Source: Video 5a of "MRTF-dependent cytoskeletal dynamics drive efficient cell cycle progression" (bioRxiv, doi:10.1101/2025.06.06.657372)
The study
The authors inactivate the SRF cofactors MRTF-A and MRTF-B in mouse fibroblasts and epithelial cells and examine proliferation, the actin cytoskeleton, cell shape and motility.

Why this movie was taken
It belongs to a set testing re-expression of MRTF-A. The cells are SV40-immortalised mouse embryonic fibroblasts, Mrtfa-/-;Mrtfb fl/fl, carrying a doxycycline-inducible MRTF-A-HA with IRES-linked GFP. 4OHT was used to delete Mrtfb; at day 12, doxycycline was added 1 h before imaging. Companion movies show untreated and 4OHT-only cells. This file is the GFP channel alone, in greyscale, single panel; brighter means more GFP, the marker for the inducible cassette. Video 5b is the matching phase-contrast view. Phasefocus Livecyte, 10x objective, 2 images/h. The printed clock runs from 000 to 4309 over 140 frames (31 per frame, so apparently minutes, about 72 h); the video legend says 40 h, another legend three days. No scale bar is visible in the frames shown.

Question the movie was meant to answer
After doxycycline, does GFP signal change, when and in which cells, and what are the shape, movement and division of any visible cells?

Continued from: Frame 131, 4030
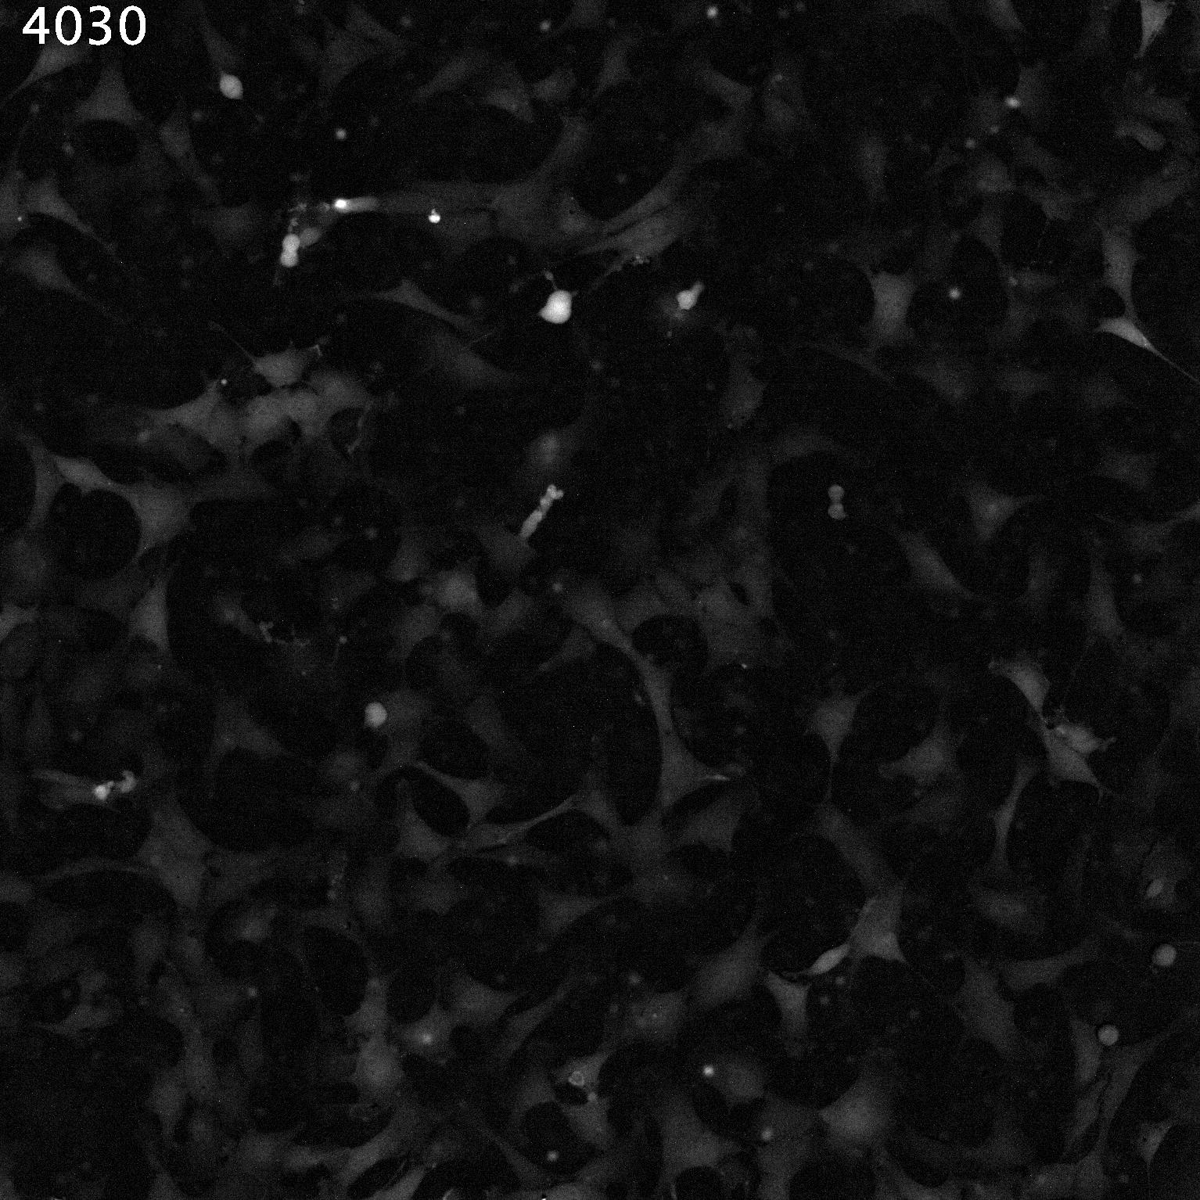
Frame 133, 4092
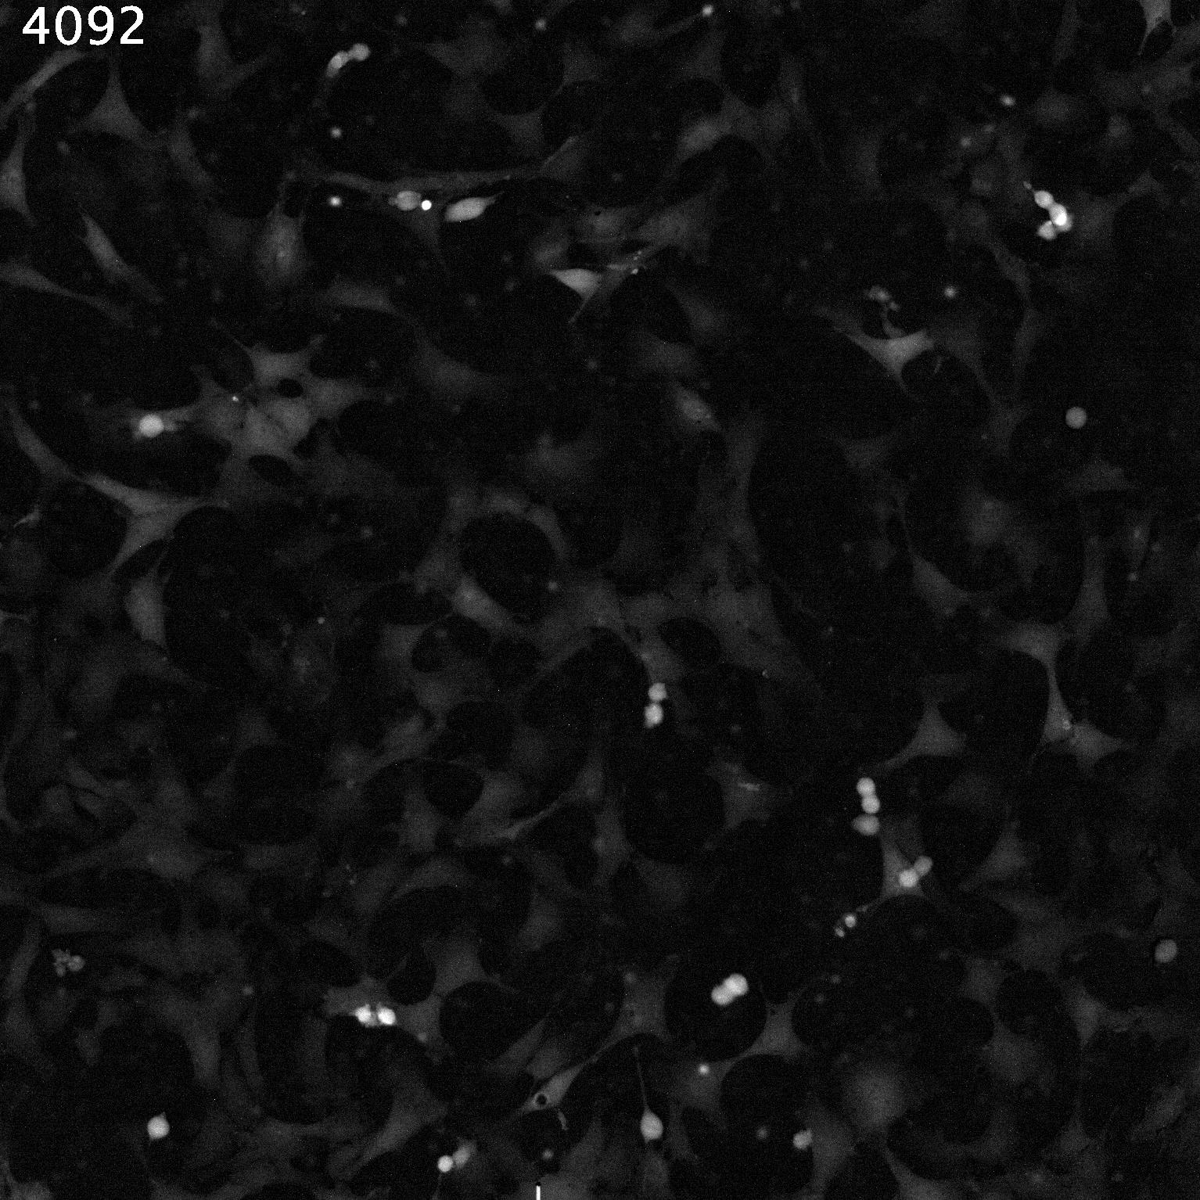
The GFP-positive fibroblasts show a new flurry of divisions, with about a dozen and a half compact or lobed bodies now visible. Near the centre, the lower part of a long, spread strand of signal is a bright spindle on a thread by clock 4061 and two lobes by 4092. If the clock is in minutes, one cell loses its spread shape and divides within about an hour. Very bright spheres in the lower middle and at lower left at 4061 are two-lobed by 4092.

Exit is equally quick: the bright ball in the upper middle is ragged by 4061, and a spread cell lies there by 4092.

The long-unsplit left-side cell becomes ragged at 4061, with only dim spread signal there by 4092. I leaned too far toward poor adhesion; delayed mitotic exit now fits better, though its daughters are not resolved.

Three-lobed bodies at upper right and lower right could be blebbing divisions, overlapping cells or multipolar mitoses, which SV40 large T can promote. Spread cells remain dim.

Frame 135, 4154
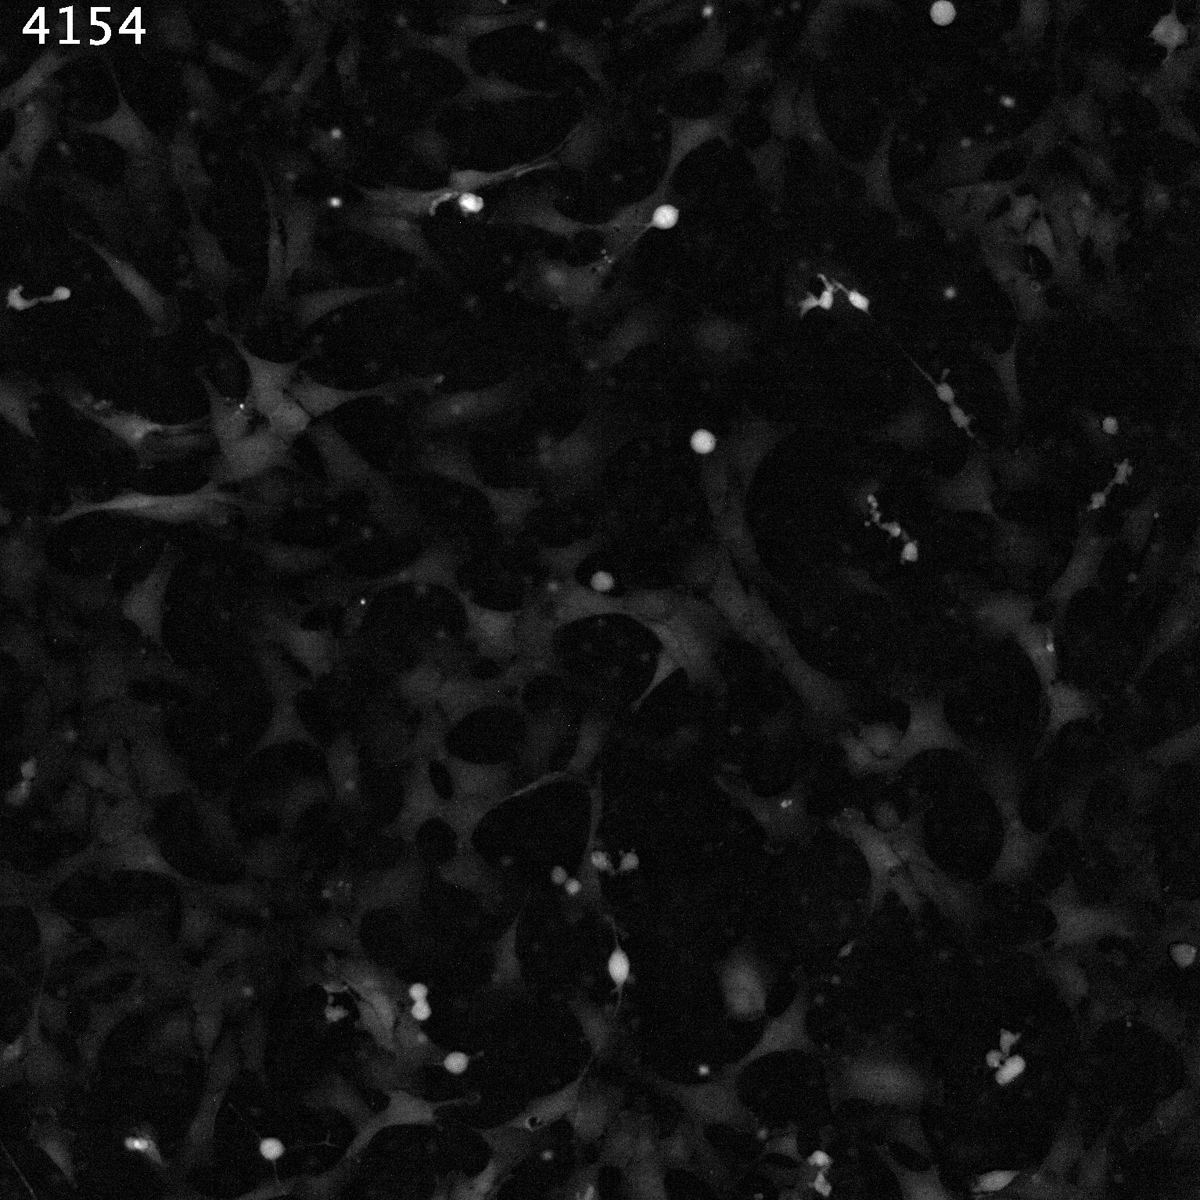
The GFP-positive fibroblasts maintain their late flurry of division, and roughly twenty compact, lobed or beaded cells are visible at clock 4154. At upper right, an angular, spread cell at 4092 is a very bright ball with a long thread by 4123 and irregular blebbing lobes by 4154. Below it, a cell rounds between two tapering processes at 4123, then becomes a beaded row along much the same line, again compatible with old adhesions guiding division.

Exit remains quick too: at lower left, a two-lobed cell gives way to spread signal by 4123.

The three-lobed body at lower right resolves into a two-lobed cell and a separate small pair at 4123, so neighbouring divisions now look likelier than the multipolar mitosis I raised. The upper-right one gives way to several small spread cells, but their parentage is unclear. The long-round right-side cell appears smaller and uneven by 4123, its outcome unresolved. Spread cells remain dim.

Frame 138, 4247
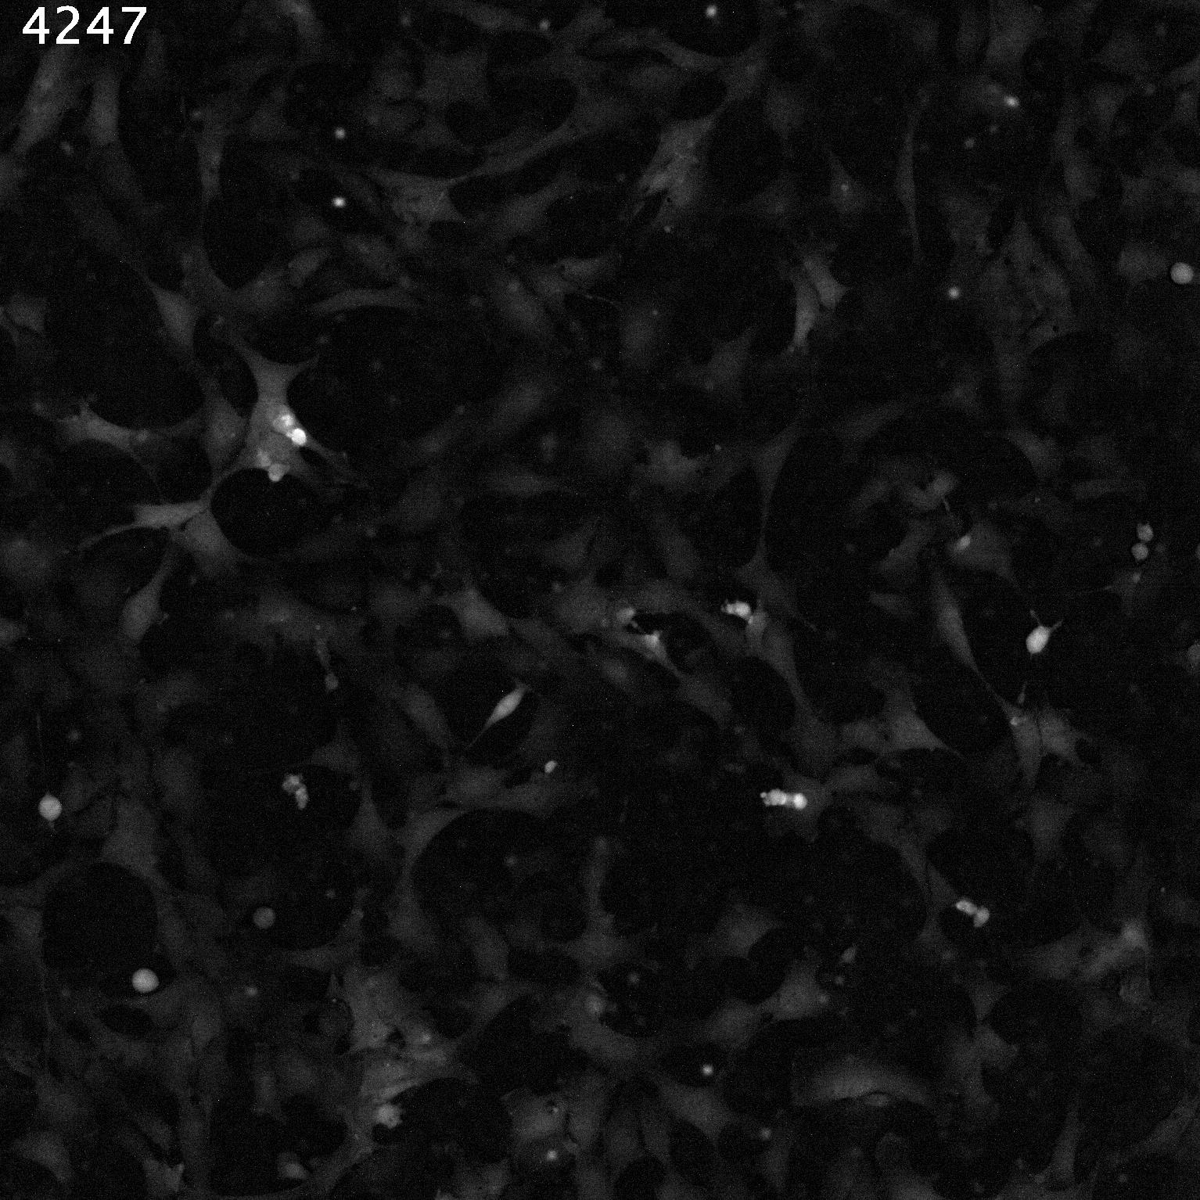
The GFP-positive fibroblasts are working through their late wave of divisions, as cells that were rounded re-adhere and others take their place. In the upper middle, the sphere on a thread stretches into a beaded strip by clock 4185 and is spreading by 4216. A tapered cell below the centre forms two lobes along its threads by 4185, then flattens, again compatible with old adhesions guiding division. The irregular lobes at upper right open into two adjoining spread cells by 4185, confirming mitotic exit, and the lobed group at lower right gives way to dim spread signal by 4216.

Entry stays fast. Two neighbours near the centre are round only at 4216 and ragged by 4247, while a spindle-shaped cell right of centre goes from tapered to two-lobed to a blebbing row in 62 clock units.

Around fifteen compact bodies remain, including cells newly drawing in on threads, so the dip from about twenty need not mean slower cycling. Spread cells remain dim.

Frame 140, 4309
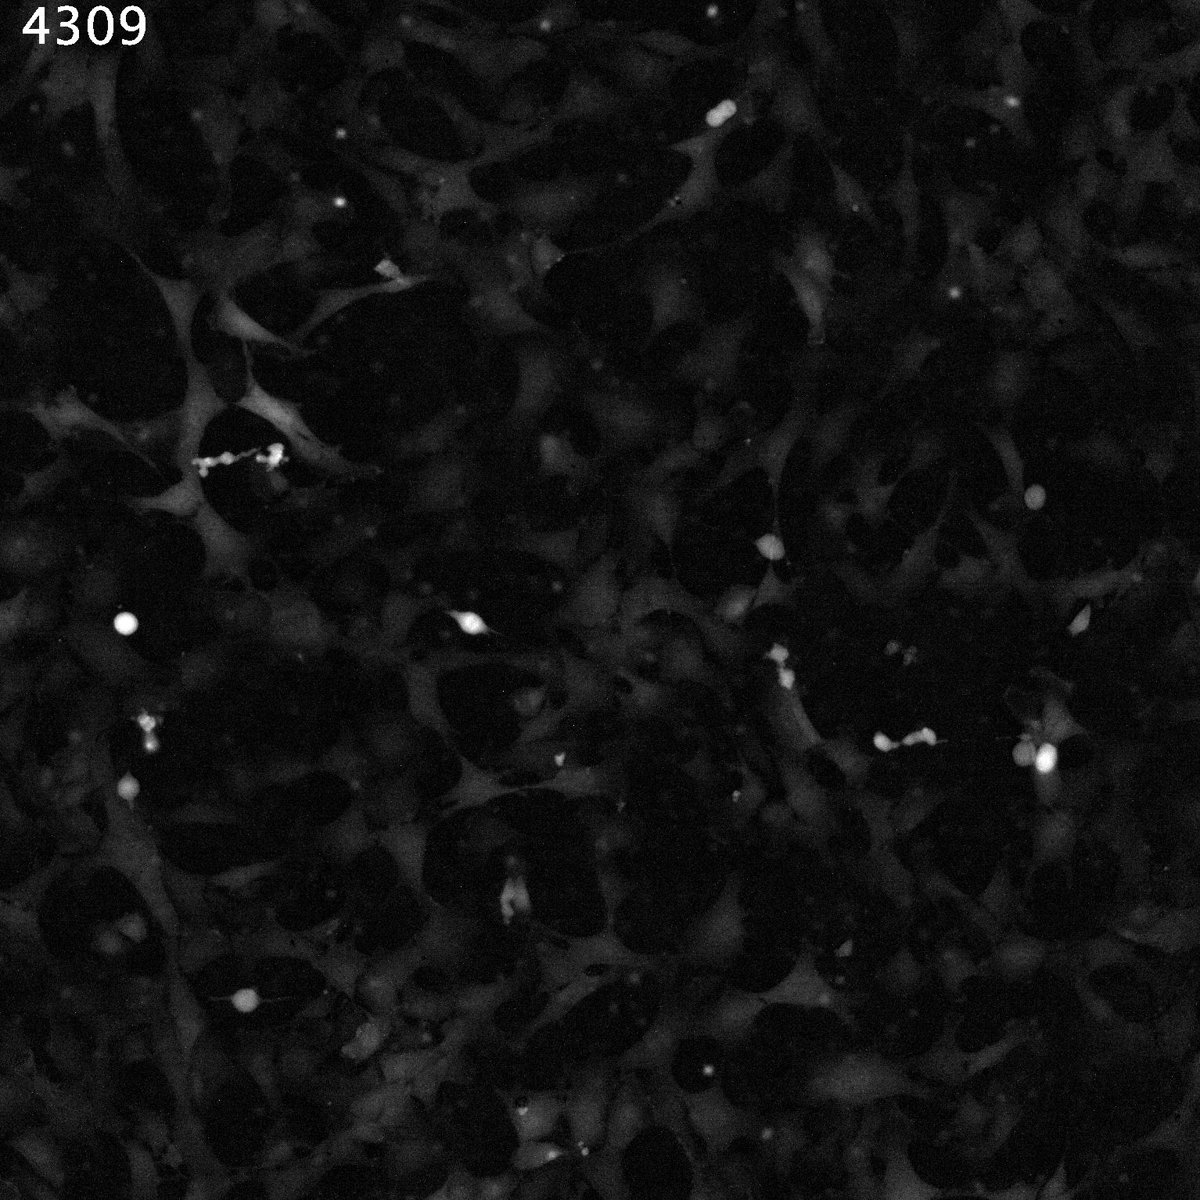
The GFP-positive fibroblasts end the movie still entering and leaving mitosis quickly, with roughly fifteen compact or lobed cells. At lower left, a sphere becomes a blebbing cluster by clock 4278 and two flattening daughters by 4309. Left of centre, a spindle-shaped cell becomes a beaded chain along its former axis, then gives way to dim, spread signal. Right of centre, two cells thickened along one long strand at 4278 are both lobed by 4309, one lying along its thread, again compatible with retraction fibres guiding division. At upper left, a very bright sphere becomes two ragged clusters joined by a beaded strand, probably a stretched, blebbing telophase, though fragmentation is possible.

Overall, near-absent GFP gave way to a field of adherent, elongated, proliferating and motile labelled cells. The matching phase-contrast view shows that nearly all cells now carry GFP, at very uneven levels, and that most dark gaps are empty. In the 4OHT-only movie the cells show no GFP, remain compact and gathered in islands, and cover about 16% of the field at the end, against about 40% here. The contrast supports rescue by MRTF-A, although GFP marks cassette expression and not MRTF-A activity.

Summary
MRTFs link actin assembly to SRF-driven transcription of cytoskeletal and adhesion genes. Here doxycycline switches on one transcript encoding MRTF-A-HA and GFP, so GFP marks cells expressing the cassette, not MRTF-A activity. At clock 000 the fibroblasts are GFP-negative; fixed specks recur in companion movies and are not cells. The first faint cells appear at 217 to 279, about 4 to 5 h into imaging. Matched to phase contrast, 18 of 25 attached cells are positive at 558 and 30 of 32 at 1116, so induction is nearly complete within a day and later increase comes mainly from division: roughly 60 labelled cells at 2232, 100 at 2790 and a dense network by 4309. Signal per spread cell levels off near 1000, so synthesis probably balances dilution and turnover. Cells stay compact and nearly still at first, then spread, elongate and migrate with broad fronts and long tails: frame-to-frame displacement rises about fivefold by 1550 to 2046. Mitotic cells round up, split, often bleb and re-spread, mostly within one to three hours.

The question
Yes, GFP changes: from none at 000, through weak signal in a few cells at 217 to 279, to almost all cells by 1116 and throughout the final field. Visible cells are first compact, then broad, angular, crescent-shaped or tapered; they migrate (1023 to 1116, 1674) and divide repeatedly (1240 to 1302, 2914 to 3038, 3968 to 4092). The companions add the control. Cells given 4OHT alone start equally slow, but show no GFP, stay compact and clustered, and move over 310 clock units near 1700 by about 0.4 of their diameter against 1.3 here; untreated cells are spread and fast from the start. This supports rescue of shape, motility and population growth by MRTF-A re-expression, in one field per condition. GFP cannot show Mrtfb loss or MRTF-A activity. At two images per hour, 140 frames give about 70 h, so the printed clock in minutes is consistent and the 40 h legend is not.

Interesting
1. One upper-right cell seen in phase contrast never gains GFP, divides near 1550, and leaves daughters that stay compact and almost stationary to at least 2604 while GFP-positive neighbours spread and migrate. This in-field contrast suggests MRTF-A acts cell-autonomously. I am fairly sure of the behaviour but it is one lineage; test by tracking many GFP-negative and GFP-positive cells and staining for HA and MRTF-B.

2. Several cells divide along threads left at rounding (3379 to 3410, 3813 to 3844, 3968 to 4030). Retraction fibres may transmit old adhesion geometry to the spindle, as edge retraction correlates with the spindle axis in other cells (PMC4910015). I am moderately sure; test by measuring axes on micropatterns, or cutting fibres by laser, with and without MRTF-A.

3. Daughters often bleb strongly before re-spreading, and the pace varies: ragged or beaded bodies mostly become spread cells (2201 to 2263, 2294 to 2418, 3255 to 3286), yet one left-side cell stays round from 3348 to about 3782 and another until 4030. Strong cortical contractility, weak membrane–cortex attachment or checkpoint delay from SV40 large T could contribute. The blebbing is clear, its cause a guess; test with myosin or ROCK inhibition, labelled histone and a death reporter across MRTF states.

